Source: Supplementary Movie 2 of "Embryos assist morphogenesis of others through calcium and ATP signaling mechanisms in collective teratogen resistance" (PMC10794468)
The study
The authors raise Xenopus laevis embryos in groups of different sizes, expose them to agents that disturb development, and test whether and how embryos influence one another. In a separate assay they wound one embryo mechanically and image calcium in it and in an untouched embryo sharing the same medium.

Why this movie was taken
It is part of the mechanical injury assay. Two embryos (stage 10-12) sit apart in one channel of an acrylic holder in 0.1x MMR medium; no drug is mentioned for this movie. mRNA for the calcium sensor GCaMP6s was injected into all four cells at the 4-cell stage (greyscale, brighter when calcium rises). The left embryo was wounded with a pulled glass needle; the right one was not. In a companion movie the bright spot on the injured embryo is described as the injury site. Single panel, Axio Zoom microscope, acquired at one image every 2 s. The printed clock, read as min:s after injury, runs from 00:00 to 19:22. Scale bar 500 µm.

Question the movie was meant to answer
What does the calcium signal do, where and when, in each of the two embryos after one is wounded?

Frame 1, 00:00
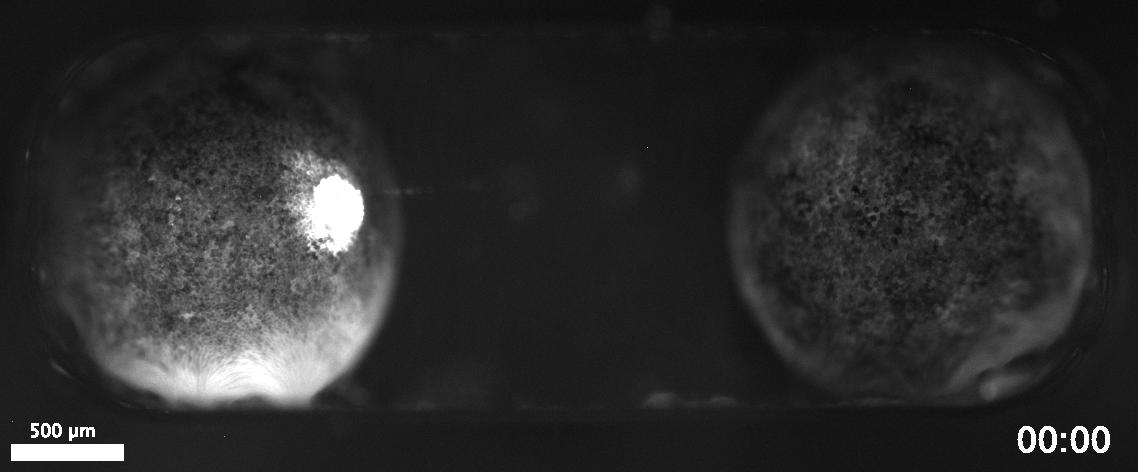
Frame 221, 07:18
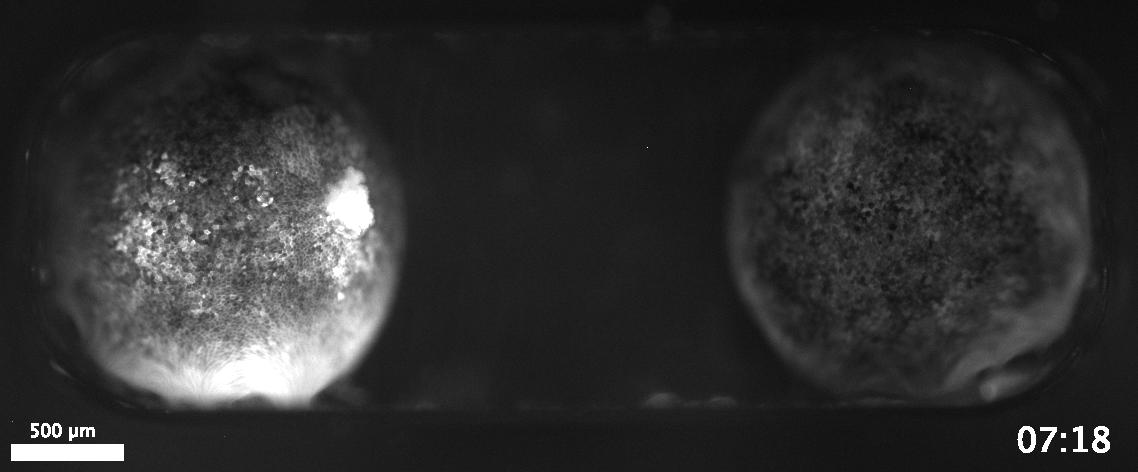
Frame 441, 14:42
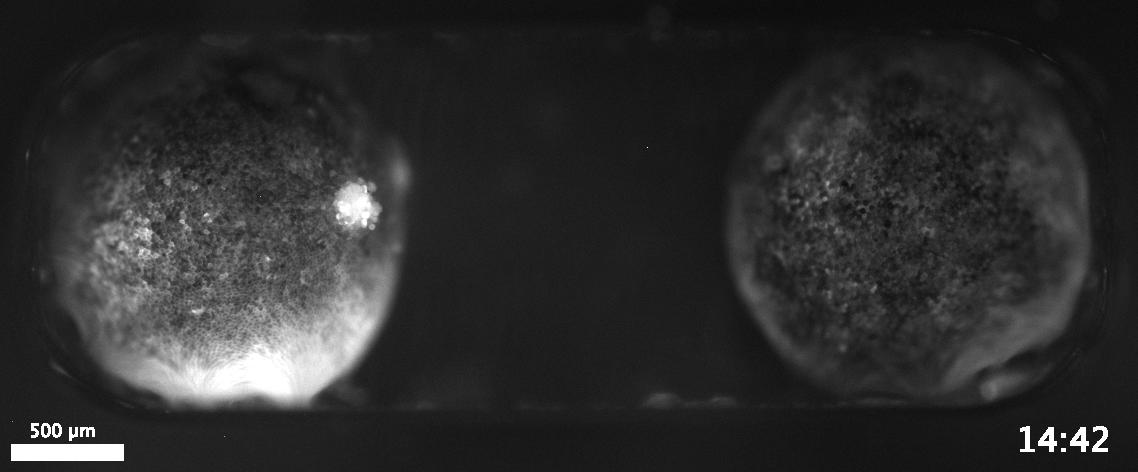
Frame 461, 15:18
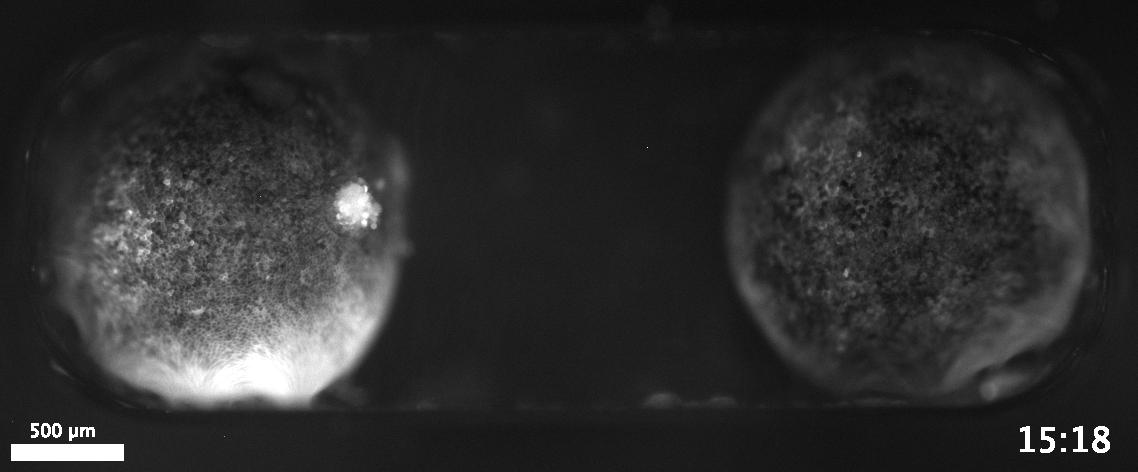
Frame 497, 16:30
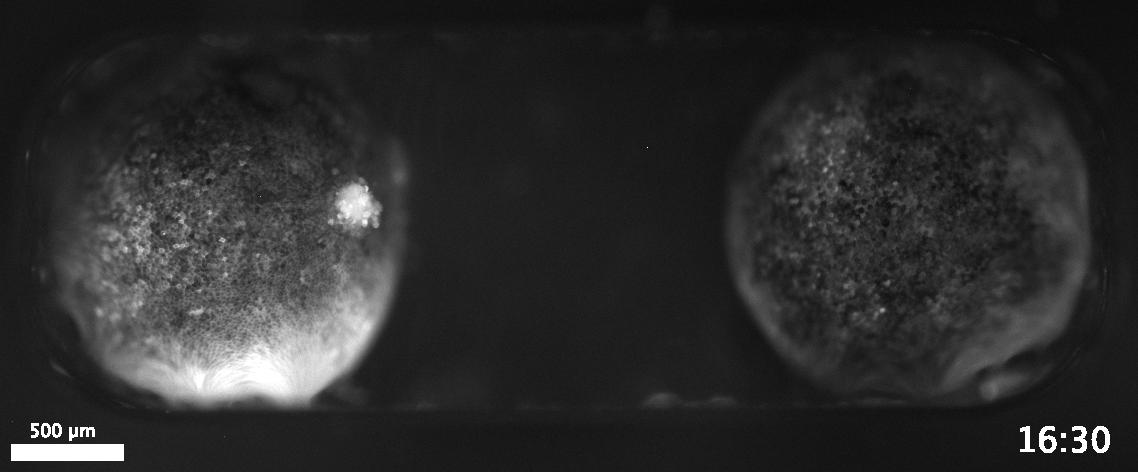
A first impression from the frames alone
The wound emits repeated calcium bursts that re-excite recovered ectoderm, with the last ones reaching less far. Seen: after the first wave, further bursts leave the wound near 03:24, 05:20, 06:40, 09:20 and 11:10. The 06:40 one reaches almost 600 µm, and later ones about 350 and 300 µm. Cells that had dimmed fire again. Established: a single bolus of diffusing agonist would normally give one decaying front. Inference: either release from damaged cells is pulsatile (secondary lysis, channel opening or contraction), or steady agonist drives oscillating store release that begins at the rim. The irregular intervals and the strong 06:40 burst argue against simple run-down.

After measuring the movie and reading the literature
A fresh wound keeps sending out calcium waves
After the first calcium wave in one needle-wounded frog embryo dies down, five more waves appear at the wound's edge over the next eight minutes and re-excite the same skin patches, and the last two travel less far than the two strongest before them.

When this Xenopus gastrula is pricked, calcium sweeps across the ectoderm and fades. Does the wound then keep firing? In this embryo it does.

The cause was not tested: nothing here images the released signal or blocks it, and the one timing test I could make was weak.

The file repeats one recording three times, so I interleaved the passes to recover every 2 s image. Movie 1 is the same embryo. The first wave is followed by five outward bursts, close to the reader's times. In 3 of 3 sectors the last two reach less far than the first and third late bursts, but there is no steady run-down: the second is shortest and the third longest. The same tissue re-fires: 83% of 169 cell-sized patches near the wound answered in at least three of four bursts. Comparable detectors find 0.1-0.7% in the untouched embryo and 0.6-7% far from the wound. Flat illumination steps exist, one ending as the first late burst begins, but they cannot draw an expanding ring.

'The wound emits' needs care. In 3 of 5 bursts the rise starts in one sector and reaches another 24-34 s later, in differing directions; in the other two it is nearly simultaneous across the sectors measured. Sweeps favour local re-triggering at the rim; simultaneous rises favour a central pulse. Bodies leave the wound from about 8:40 to 11:40, and the saturated core hides its timing. I lean to re-triggering by a lasting irritant, about 45%, with pulsed release at 35%.

Sepaniac and colleagues found that a second wound at ~120 s evokes little calcium in Xenopus gastrulae, and minutes later a near-full response. A recovery rule would be attractive, but here the second burst is full-sized in one sector only 106 s after the first, and burst size tracks the preceding interval only weakly (values). I do not claim it.

In Movie 3 the injured embryo goes quiet, then launches one late wave at about 8:34, coinciding with a light step. An ATP bolus on an intact embryo gives a plateau with one small second hump; the dose is not matched.

The paper describes a wave in the injured embryo and kymographs only receivers. Supplementary Fig. 7 plots later humps in 2 of 5 control and at least 1 of 5 suramin-treated injured embryos, without remark. Calcium oscillation after wounding is known in cultured corneal endothelium. Left as new is a series of fading bursts from one wound in one Xenopus gastrula: a new case of a known kind.

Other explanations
1. Pulsed release from damaged cells, each pulse making one diffusing front: ~35%. For: irregular gaps; near-synchronous rise of B3 and B5 across 100-240°; bodies leaving the wound around B4-B5; slowing in some fits. Against: B1-B3 precede visible extrusion; B1, B2 and B4 sweep round the rim. The saturated core hides any release event.
2. Steady agonist with intrinsic store oscillation, staggered from the rim: ~13%. For: 126-164 s median intervals with narrow spreads. Against: varied leading sector; Movie 4 ATP plateau, though its dose at the embryo is unknown.
3. Disturbance or second poke: ~5%. For: a light step ends at 3:28 with B1, and one at 8:32-8:36 in Movie 3 coincides with its late wave, so 2 of 6 late waves. Against: no step at B2, B3, B5 or B4's onset; no needle seen.
4. Illumination, drift or bleaching: <1%. Travelling fronts are absent in the receiver and far field.
5. Rotor pinned to the wound: ~1%; direction is inconsistent.

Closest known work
Nearest: PMC10918254 (opened, passages), Sepaniac 2024. Wounding Xenopus blastulae/gastrulae gives an undamped, autoannihilating calcium wave with a latent period; a second wave came from a second wound. Same: species, stage, GCaMP6, wound. Left as new: several fading bursts from one wound. 
PMC6409003 (opened, passages): wounded bovine corneal endothelium; many cells oscillate in calcium after wounding, linked to ATP and IP3. Same kind (re-firing after one wound); differs in being a cultured monolayer and cell oscillations.
PMC12516192 (opened, one passage): Xenopus epithelium contracts transiently to lysate; pulses 600 s apart do not desensitise it. Contraction, not repeated wound waves.
PMC3629559 (abstract only): Drosophila wound calcium flash. PMC5317010 (abstract only): oscillating calcium waves in fly discs.

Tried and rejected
Refractory timing as the pacemaker: not supported (r about 0.36 over 12 dependent pairs; B2 full-sized at 106 s in one sector). Looping: three passes, interleaved; no jump remains. Illumination steps: flat, cannot make rings. Drift: whole-region phase correlation failed early while the wave dominated; a local high-passed patch gave up to ~3.5 px. Diffusion versus relay: undecided for later bursts. Core flash before each burst: blocked by saturation. Rotor: direction inconsistent. Movie 1 as replicate: same recording.

